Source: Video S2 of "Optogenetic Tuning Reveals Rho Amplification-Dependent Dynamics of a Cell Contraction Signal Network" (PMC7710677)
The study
The authors use light to perturb signalling proteins in cultured human U2OS osteosarcoma cells, and combine imaging with mathematical modelling to study the network of GEF-H1, Rho and myosin that controls local cell contraction.

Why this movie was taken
To record responses to acute, local targeting of a Rho-activating GEF to the plasma membrane. TIRF microscopy, which images near the attached cell surface. Four cells, each shown as a left/right pair: the left panel is the perturbation construct (mTurquoise2-eDHFR fused to GEF-H1 C53R, a mutant that does not bind microtubules, top row; or to LARG, bottom row); the right panel is either the Rho activity sensor (mCherry-Rhotekin-GBD, left half) or myosin (mCherry-NMHCIIa, labelled Myosin 2, right half). Cells also carry an artificial receptor immobilised on the glass. At time 0 a focused 405 nm pulse uncages a dimerizer so that the construct can bind the receptor. False colour; brighter appears to mean more signal. Printed clock -00:11 to 02:19 min:sec; stated frame rate 60/min. Scale bar 10 µm.

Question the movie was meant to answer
After the light pulse, do the Rho sensor and myosin signals change, and if so when, where and for how long, with each GEF?

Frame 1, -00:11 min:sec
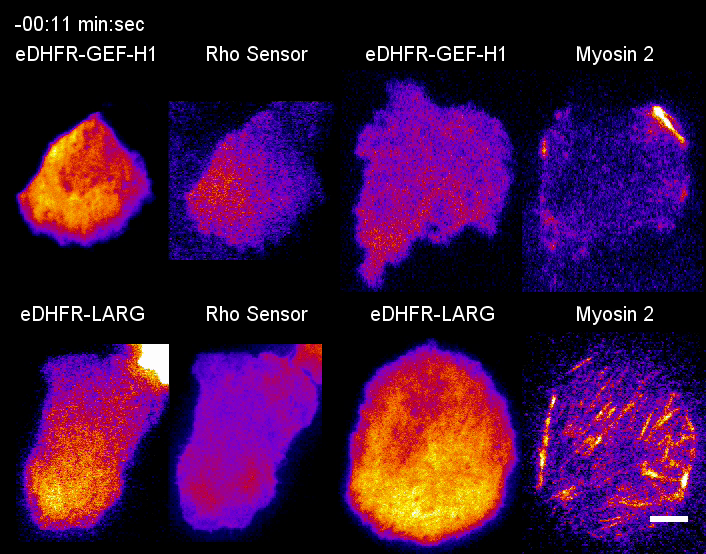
These adherent U2OS cells control contraction locally through Rho. A GEF loads Rho with GTP at the plasma membrane; active Rho then acts through ROCK to promote myosin light-chain phosphorylation and myosin-2 filament assembly, and through formins to build actin. In other work by this field, GEF-H1 can itself be recruited by active Rho, giving positive feedback, while myosin is linked to slower inhibition. The experiment will tether GEF-H1 C53R, freed from microtubule sequestration, or LARG to glass-bound receptors in a small patch, and test how Rho and then myosin respond.

Eleven seconds before uncaging, the cells are at baseline. Both GEFs are spread broadly beneath the cells with no focused patch, as expected for a largely cytosolic pool; their smooth gradients probably reflect expression, cell thickness and closeness to the glass. The Rho sensor is similarly diffuse, so no discrete zone of Rho activity stands out from unbound sensor. Myosin is not starting from the same place in the two cells: the GEF-H1 cell has little besides one strong bundle and small clusters at its margin, whereas the LARG cell already carries many stress-fibre-like filaments and edge bundles. Any new myosin must be judged against that pre-existing contractile architecture.

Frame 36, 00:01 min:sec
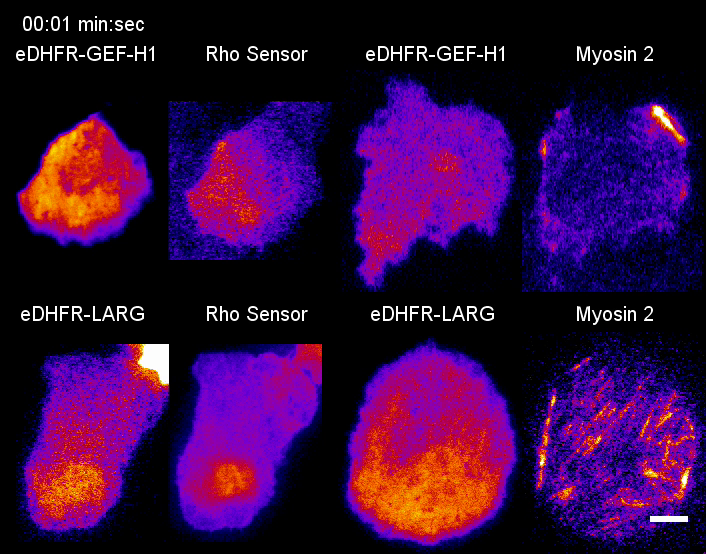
Uncaging has begun to tether the GEFs, and Rho is the first downstream component to respond, with both GEFs. In the LARG cell, a compact zone of Rho sensor appears in the first frames after the pulse and is plain by 1 s, while LARG itself becomes only slightly more concentrated. The sensor patch stands out more than the LARG patch, probably because each GEF can activate many Rho molecules and because unbound LARG obscures the tethered fraction. A weaker surrounding halo may reflect diffusing active Rho or uncaging at the beam's fringe.

GEF-H1 forms a faint patch in the myosin-reporter cell. In its partner cell, Rho sensor already rises over the target within the same second while its surroundings stay level, so GEF-H1 loads Rho about as promptly as LARG, if more faintly. Cell-wide LARG signal faded before the pulse, then rebounded at time 0 and is fading again; violet light probably recovers a reversible dark state of mTurquoise2, so these swings do not mean that cells lose or gain LARG. Myosin keeps its existing bundles in both cells, consistent with the slower steps of ROCK signalling, light-chain phosphorylation and filament assembly.

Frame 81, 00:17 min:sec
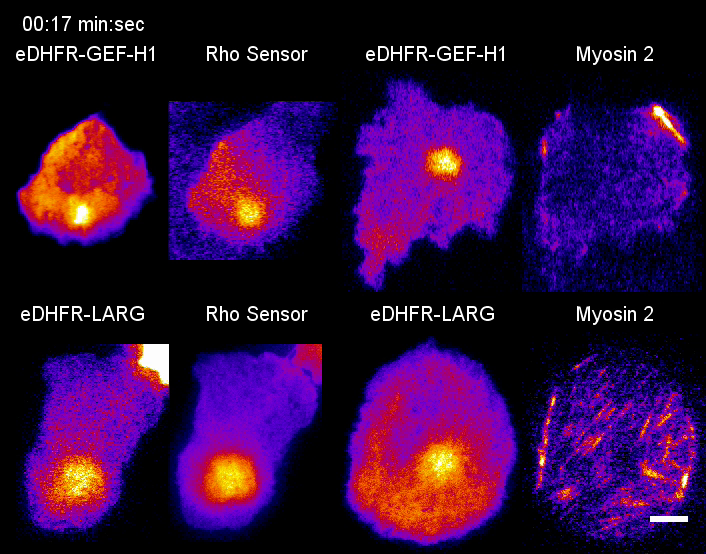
Both GEFs are now being captured from the cytosol onto the immobilised receptors, and active Rho builds up over them. GEF-H1 C53R forms dense patches that are still strengthening at 17 s. The matching Rho-sensor patch is clear by 4 s and grows alongside it; the sensor focus at the cell edge changes little, so it is not part of it. In the LARG cell, Rho rises steeply until about 7 s and then only slowly, suggesting that GTP loading is approaching balance with GAP-driven hydrolysis, although limited free sensor could also flatten the rise. That limit is plausible: sensor far from the LARG patch was steady before the pulse, then loses roughly a third of its signal as the patch fills, which fits depletion into the patch better than bleaching. The GEF-H1 cell shows no such dimming.

Rho activity stays centred on the tethered GEF rather than sweeping across the cell, probably because GAPs inactivate Rho as it diffuses away. Myosin forms no distinct filaments at either target and its old bundles persist, but its mean signal over the GEF-H1 target begins to creep up from about 12 s while the surrounding ring stays level. The earliest myosin recruitment thus trails Rho by some 10-15 s.

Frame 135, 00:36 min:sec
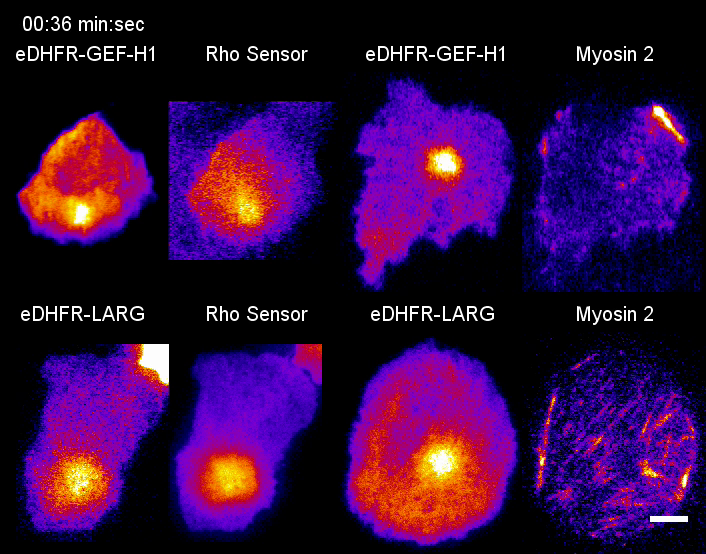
Myosin is now beginning to assemble visibly in response to GEF-H1. Small foci emerge from about 26 s out of the faint earlier rise and are clearer by 30-36 s. Allowing for the offset between panels, they lie around the margin of the GEF-H1 patch and are separate from the old edge bundle. They are probably short filaments assembling after ROCK-driven light-chain phosphorylation. In the LARG cell, a few faint foci also appear at the target margin by 32-36 s, on the side away from the bright bundle, and mean myosin at the target edges up while the surrounding older filaments dim; this response is tentative. The older filaments had started to fade before the pulse, through bleaching, turnover or both.

Rho is no longer rising with its activators. Both GEFs stay tethered, and the patches in the myosin-reporter cells strengthen further. Over LARG, Rho sensor plateaus or dips slightly. Over GEF-H1, the sensor patch holds until about 32 s and then loses contrast while sensor brightens in the neighbouring cytoplasm. Bleaching is a poor explanation, because sensor elsewhere in this cell does not dim. Inhibition may be building at the patch. Some active Rho may be spreading, perhaps helped by recruitment of free GEF-H1, but much of the neighbouring gain is not specific, since signal outside the cell rises too.

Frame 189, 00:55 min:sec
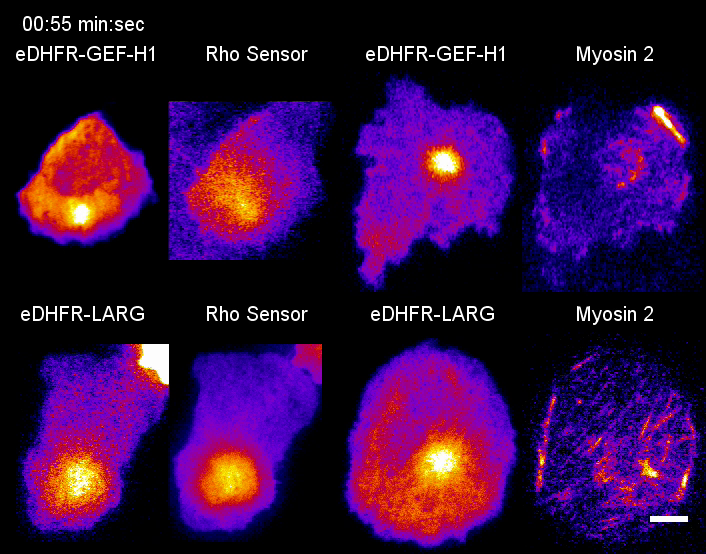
Myosin is now clearly assembling where GEF-H1 was tethered. The few foci of 36 s grow steadily into a cluster of short, curved filaments and puncta around and over the GEF-H1 patch, reaching slightly beyond it, while the old edge bundle persists. Such steady, local growth fits Rho-driven filament assembly by ROCK better than relocation of an existing bundle. Myosin is also assembling in the LARG cell: the tentative foci strengthen from about 40-45 s into a patch of puncta on one side of the target, more appear along an adjoining margin, and the bright bundle on the opposite side thickens, while other older fibres dim. The two myosin responses are therefore close in time.

Active Rho follows the opposite course over GEF-H1. In the partner cell, the sensor patch has lost about half of its contrast although GEF-H1 stays tethered, so loss of the activator is not the cause; nor is simple sensor bleaching, because the rest of the cell has not dimmed. Myosin-linked inhibition could explain this, but the two signals come from different cells, and some spread of active Rho may contribute. Over LARG, Rho sensor stays on its plateau, even though myosin has begun to gather at a LARG target.

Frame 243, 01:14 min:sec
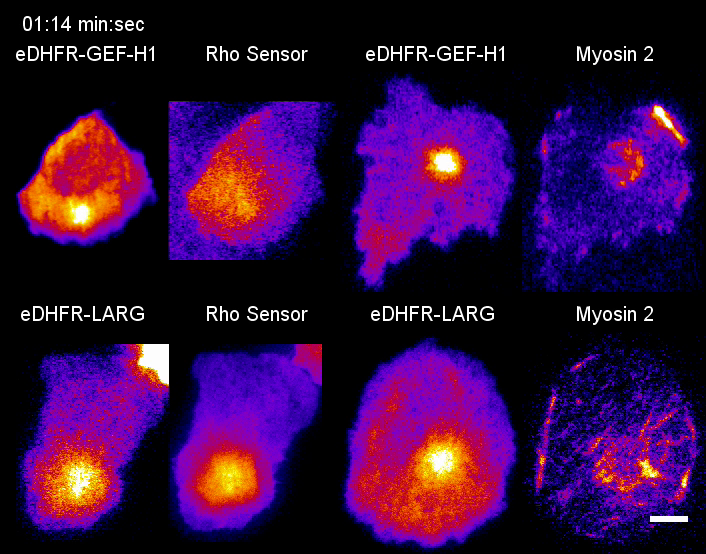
Myosin assembly is now well under way at both targets. In the LARG cell, short filaments and puncta steadily fill in around the LARG patch, forming a loose, partly closed ring that joins the bright cluster beside it, while the older edge bundles do not strengthen. This fits local, Rho-driven filament assembly. Over GEF-H1, the myosin cluster keeps growing at least as fast as before and forms a clearer arc of curved filaments on the side nearer the edge bundle. Myosin may favour the margins because actin is better organised there or because filaments are moved outward.

The GEFs differ more in their Rho output. Over GEF-H1, the sensor patch has almost merged with its diffuse surroundings although the GEF remains tethered; over LARG, it stays strong. Myosin assembly therefore need not abolish Rho activity. In other work, myosin is held to mediate negative feedback by competing with GEF-H1 (PMC13646499); LARG may escape this. Positive feedback alone is a less obvious difference, since the PH domains of both GEFs bind active RhoA with similar affinity in vitro (PMC5988292). Different cells and expression levels leave the cause unproven.

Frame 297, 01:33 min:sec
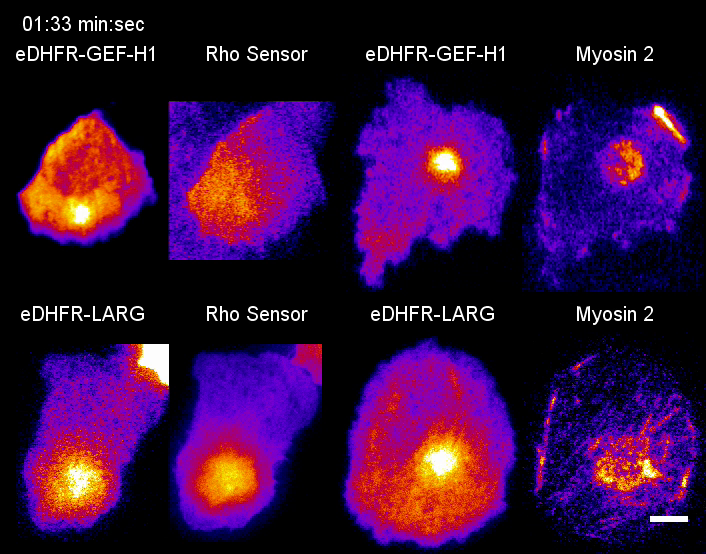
Myosin keeps assembling at both targets, so its response is sustained while Rho activity over GEF-H1 is already well past its peak. Over GEF-H1, the curved filaments thicken and the arc broadens inward into a crescent, which is still open on the side toward the cell's interior. Over LARG, the loose ring becomes more continuous and its rim strengthens. Older edge bundles do not strengthen in either cell, so this remains a local response. The inward growth weakens the earlier idea that filaments are moved outward; assembly may simply start sooner at the margins, where usable actin is available.

Over GEF-H1, Rho sensor contrast is now back close to its pre-pulse level, although the GEF stays tethered. Over LARG, the Rho zone remains strong; its centre is slightly dimmer while its extent is unchanged, which bleaching or mild inhibition could explain. Continued myosin gain as Rho falls over GEF-H1 probably reflects slow filament growth and turnover downstream of ROCK. Neither cell outline visibly retracts. Faint streaks radiate from the LARG patch, but similar streaks were there at the pulse, so they are weak evidence of tension.

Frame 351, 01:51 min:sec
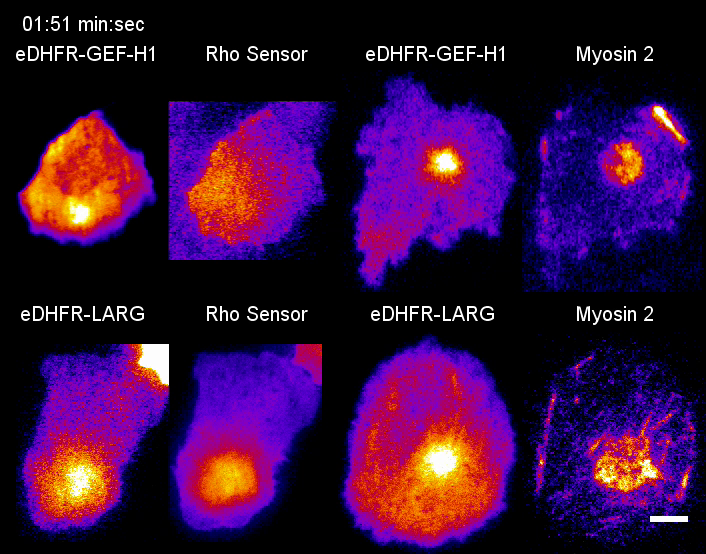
Myosin assembly continues in both cells and now goes mostly into infilling zones that already exist. Over GEF-H1, short filaments pack the interior of the crescent at an undiminished pace while its outer rim barely gains and its outer boundary barely moves. Over LARG, the far side of the ring and its interior strengthen, so myosin becomes more evenly spread instead of being dominated by the bright cluster beside it. This supports margin-first assembly followed by infilling. The nearly fixed boundaries suggest that the early reach of active Rho and ROCK sets the extent of assembly, while filament growth and turnover set its pace.

Rho activity does not recover over GEF-H1: the sensor forms no distinct patch although the GEF stays tethered, so this looks like sustained suppression or adaptation rather than a brief dip. That myosin keeps accumulating there shows that it does not need a visible Rho patch to persist, at least over this time. Over LARG, a strong Rho zone persists but dims slightly, again compatible with bleaching or mild inhibition. Neither cell outline visibly retracts, so the assembled myosin has not produced overt contraction, perhaps because adhesions hold the edges.

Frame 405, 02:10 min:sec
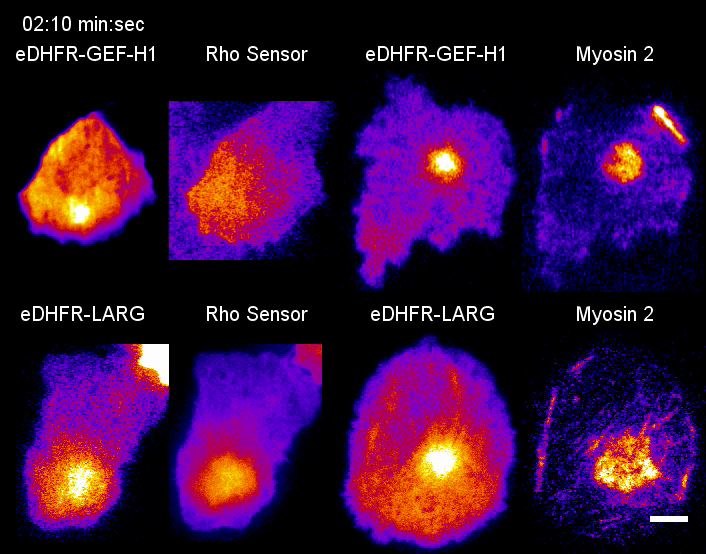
Myosin is still accumulating at both targets, so the contractile network has not reached a steady state two minutes after the pulse. Over GEF-H1, the interior of the cluster brightens by roughly a quarter in these 19 s while its rim stays level and its outer boundary draws in very slightly; the cluster is becoming denser and more compact, which could mean preferential central assembly or filaments drawn inward. The LARG cluster also gains in its rim and interior, becomes more even and still has dimmer gaps among its short filaments. Assembly thus continues to outrun disassembly, although the LARG cluster is now growing more slowly.

The two GEFs still differ in Rho activity. Over GEF-H1 the Rho sensor shows no distinct patch. It is brightest to one side of the tethered GEF, but so it was before the pulse, so the cell has returned to its resting pattern on a raised background, with no second pulse or recovery. Over LARG the Rho zone persists and fades only slightly. Myosin growth therefore outlasts the visible Rho peak over GEF-H1, probably because low residual Rho-ROCK signalling or slow filament turnover sustains it. This is compatible with feedback inhibition of GEF-H1 but does not prove it. Neither cell outline visibly retracts.

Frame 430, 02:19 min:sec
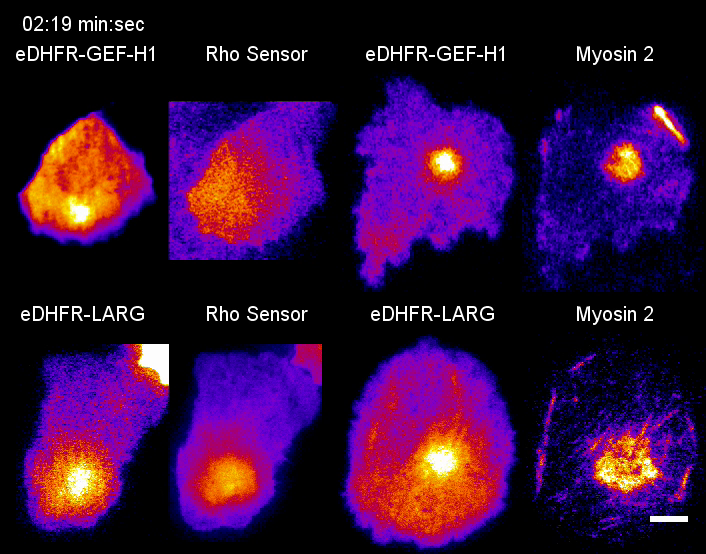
Myosin continues to build over these last nine seconds, slowly but beyond the flicker between frames. Over GEF-H1 the centre of the cluster still brightens, by roughly a tenth, while its rim is level or falling, so the cluster goes on becoming denser within a nearly fixed boundary. Over LARG the interior and rim gain a few per cent, and short filaments still join the cluster to neighbouring older fibres. Net assembly has therefore not stopped when the recording ends, and the final plateau, if there is one, is not captured.

Rho output still separates the two GEFs: LARG keeps a distinct though slowly fading Rho zone, whereas tethered GEF-H1 has none, with no late recovery. Each GEF therefore triggers a local myosin response that lasts to the end, but only LARG sustains clearly local Rho activity. Selective inhibition of GEF-H1 by myosin would explain this, but one cell per condition, with Rho and myosin recorded separately, cannot establish it. Cell edges still do not visibly retract.

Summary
In these U2OS cells, a tethered GEF loads Rho with GTP at the membrane. Rho then drives myosin-2 assembly, known from other work to run through ROCK and light-chain phosphorylation. Before uncaging, neither GEF nor Rho sensor formed a patch at the target. After the pulse, both GEFs gathered on the receptors and Rho sensor rose over them within about 1 s, more conspicuously with LARG; the GEF-H1 patch was plain by 4 s. Over LARG, Rho climbed steeply until about 7 s, then held a strong plateau that faded slowly after about 1:25. Over GEF-H1, the Rho patch held until about 32 s, lost half its contrast by about 55 s and was back near pre-pulse contrast by about 1:33, although the GEF stayed tethered. Myosin lagged: its mean signal over GEF-H1 crept up from about 12 s, foci were visible from about 26 s and a cluster was clear by 55 s. At the LARG target, tentative foci appeared by 32-36 s and were clear by 55 s. Both clusters then filled in and were still gaining at the end. Cell outlines did not visibly retract.

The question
Rho and myosin both respond locally to each GEF, Rho first. The Rho response to GEF-H1 is transient (-0:11, 0:17, 1:14 and 1:51), whereas the response to LARG lasts to 2:19. Myosin appears some 10-30 s later at both targets and is still growing at the end (0:17, 0:55, 1:51 and 2:19). The movie answers clearly for these four cells, but only partly in general: there is one cell per condition, no control for uncaging without a GEF, and Rho and myosin were recorded in different cells. Myosin inhibition of GEF-H1 fits the difference but is not demonstrated. Onset of the LARG myosin response is imprecise because fading older filaments obscure it, and the end point of myosin growth is not recorded.

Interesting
1. Myosin assembles first around the target margins, then fills the interior (0:55 versus 1:51). Over GEF-H1 the centre keeps gaining late while the rim stalls, so the cluster becomes more compact. Actin may be better organised at the margin, or strong central signalling may delay assembly; filaments may also be drawn inward. The pattern is fairly clear, its cause unknown. Image actin, active Rho and myosin together, and vary patch size.

2. Myosin over GEF-H1 goes on accumulating after the Rho patch has vanished (1:33-2:19). Low residual Rho-ROCK signalling or slow filament turnover may sustain it. Rho sensor also brightens across this cell, but by a similar amount everywhere and partly outside the cell as well, so spread of active Rho is at most a small part of it. Confidence is moderate for the timing, low for the cause. Record Rho and myosin in one cell, add a ROCK inhibitor after the Rho peak, and compare a non-binding sensor.

3. In the LARG cell, many older filaments away from the patch dim. The dimming starts before the pulse and is mostly complete by about 36 s, before most of the local myosin accumulates, so a limited myosin pool cannot be the whole cause. It does speed up from about 10 s, and the GEF-H1 cell shows little such loss, so bleaching at a common rate does not explain it either. Confidence is low. Test with unstimulated bleaching controls, photoconvertible myosin and ROCK inhibition.

